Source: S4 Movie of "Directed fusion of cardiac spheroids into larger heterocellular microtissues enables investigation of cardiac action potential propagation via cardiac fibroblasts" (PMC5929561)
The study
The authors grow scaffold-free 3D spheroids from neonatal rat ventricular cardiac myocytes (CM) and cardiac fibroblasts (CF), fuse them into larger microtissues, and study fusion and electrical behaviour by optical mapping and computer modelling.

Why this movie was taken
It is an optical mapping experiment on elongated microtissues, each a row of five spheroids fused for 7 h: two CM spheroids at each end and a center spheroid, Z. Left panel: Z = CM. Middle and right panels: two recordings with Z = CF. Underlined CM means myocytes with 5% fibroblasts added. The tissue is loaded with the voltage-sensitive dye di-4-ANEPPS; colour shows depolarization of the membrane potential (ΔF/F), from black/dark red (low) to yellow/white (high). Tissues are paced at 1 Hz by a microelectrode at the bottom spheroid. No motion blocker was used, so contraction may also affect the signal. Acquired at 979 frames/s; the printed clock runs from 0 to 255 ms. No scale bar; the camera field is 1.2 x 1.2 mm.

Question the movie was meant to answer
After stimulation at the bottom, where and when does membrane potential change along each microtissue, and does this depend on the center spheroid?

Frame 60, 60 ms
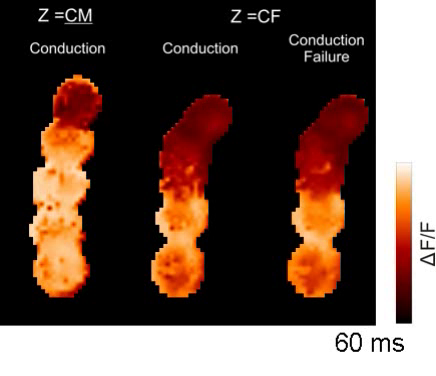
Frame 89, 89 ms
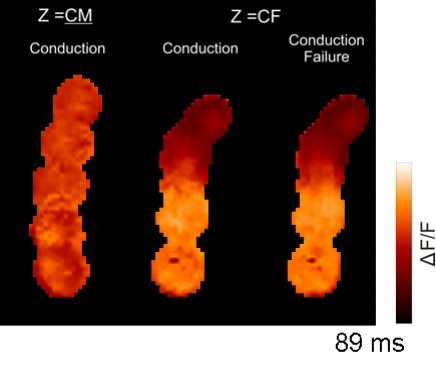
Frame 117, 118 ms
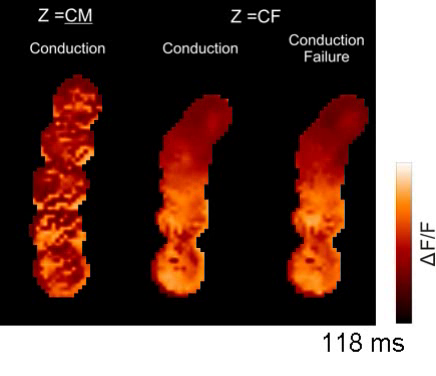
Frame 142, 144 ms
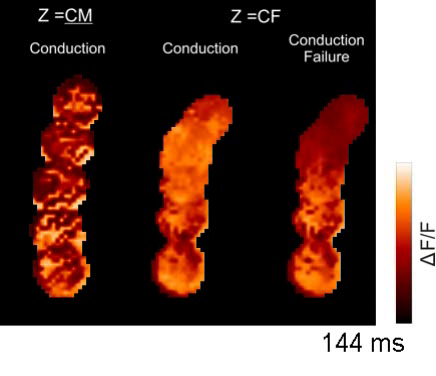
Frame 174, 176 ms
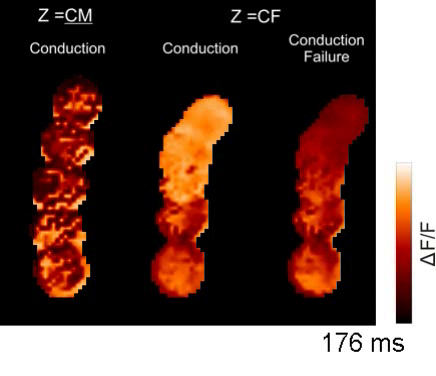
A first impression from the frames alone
The fibroblast center responds differently to drive from its two ends. Seen: drive from the near muscle leaves a steep fading gradient for tens of milliseconds. After the far muscle fires, the center rises almost evenly to its near border by about 160 ms, to a higher level. Inference: coupling may be stronger at the far junction, the center may add active current once partly depolarized, or the second input may add to residual charge. Each predicts direction-dependent conduction, which the background does not mention.

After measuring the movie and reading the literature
Fibroblast bridge adds two fading voltage inputs
In one beat of one tissue the fibroblast centre looks evenly lit after the far muscle fires, mostly because a second fading input adds to charge left by the first; whether the far input truly spreads further is unsettled.

The deciding test, pacing this tissue from its far end at rest, is not in the data, and there is one conducting beat in one tissue.

What the reader saw is in the pixels. After the near muscle fires, the rise through the fibroblast centre drops from 0.43 to 0.07 (length 19 display pixels, 91 um). After the far muscle fires, the total rise is 0.37-0.45 in 10 of 10 rows.

That evenness is mostly not a property of the far junction. When the far muscle fires, the centre still carries charge from the first input. The failed beat, apparently of the same tissue (r=0.92 at rest, 0.95 in the first response), shows this residue directly: 0.29 near and 0.07 far at the time of the plateau. Subtracting it leaves a far input that also fades, 0.39 to 0.12. Two opposite gradients give a flat sum.

I tested whether a symmetric centre would be enough. Adding the mirror image of the first response to the failed-beat residue gives a near-flat 0.30-0.38 over nine rows, but below the observed value in 9 of 10 rows. The net far input is also longer than the first response in 9 of 9 columns, 30 against 19 pixels, and the paired difference excludes zero; even the jump alone does so narrowly. Those columns are neighbours in one beat. After each pixel is scaled by its own amplitude, the jump is longer in only 3 of 6 choices of border, while the net input stays longer in 6 of 6, once by 2 pixels. The net input also includes a slow foot before the far upstroke. A modest asymmetry is therefore possible but not established, and its cause is untested.

Display scaling probably helps: rest level differs between pixels and maxima are nearly uniform in the left panel, though the middle panel fits this less well (slope -0.45). By eye, the paper's absolute plots show a weaker centre and graded second peaks.

The paper already describes both depolarizations as decremental. Its model has two humps at the fibroblast centre but a U-shaped profile, not a flat one, so it supports the addition and not the evenness. It contains sodium current, so it does not exclude an active contribution.

Of the reader's three readings, addition to residual charge is supported as the main cause, active current is open, and stronger far coupling is weakly possible. Residual charge alone does not predict direction-dependent conduction, because it would occur in a symmetric tissue.

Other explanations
1. Real difference between the two directions (far junction, geometry or wider cell mixing), about 15%. For: net length 30 against 19 px, 9 of 9 columns, shortfall of the mirrored prediction. Against: for the jump it vanishes or reverses in 3 of 6 border choices after amplitude scaling; the net signal includes the slow foot before the far upstroke (conducting beat already 0.13 against 0.07 in the failed beat at the far border, 128-132 ms); one beat. The mechanism is untested.
2. Active fibroblast current once partly depolarized, about 20% as a contributor (can coexist with summation). For: SCN2A/SCN5A mRNA, the model needs gNa for conduction, and the mirrored sum falls short. Against: the far input fades with distance. Not excluded.
3. Contraction or early repolarization, partial. Spheroid 2 returns to rest by about 155 ms in both beats, and subtraction leaves about zero there. Motion from the far muscle's own contraction is not removed.
4. Noise, rejected for the flat profile: rest noise about 0.02.

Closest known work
Nearest: PMC5929561 (source, opened): same two decremental depolarizations in Z. Left as new: only a possible difference in spread length between the two inputs, 1 beat, not established.
PMC4886689 (opened in part): passive spread across scar in intact mouse heart can activate the far side; no two-input comparison in the passages read.
PMC10891142 (opened in part): simulated myocyte-fibroblast motifs, one asymmetric and stimulated from either side; no spatial gradient in the passages read.
PMC7113375, PMC5081362, PMC3564921 (search results only, not opened): fibroblast loading or excitable fibroblasts.
Searches for direction-dependent myocyte-fibroblast conduction gave no direct match.

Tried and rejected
Decay length of the total second response: meaningless, the profile is flat. Ratio of net second to first response: diverges where the first is near zero. Duplicate frames: none identical in the tissue area. S1 brightness: no use here. Spheroid 5 amplitude in a check: the box included dark background, so it is not used. My first draft said the jump overlapped the first response; the separate intervals do, but the paired difference excludes zero (0.2-9.5 px). Figures were read by eye, not digitized.

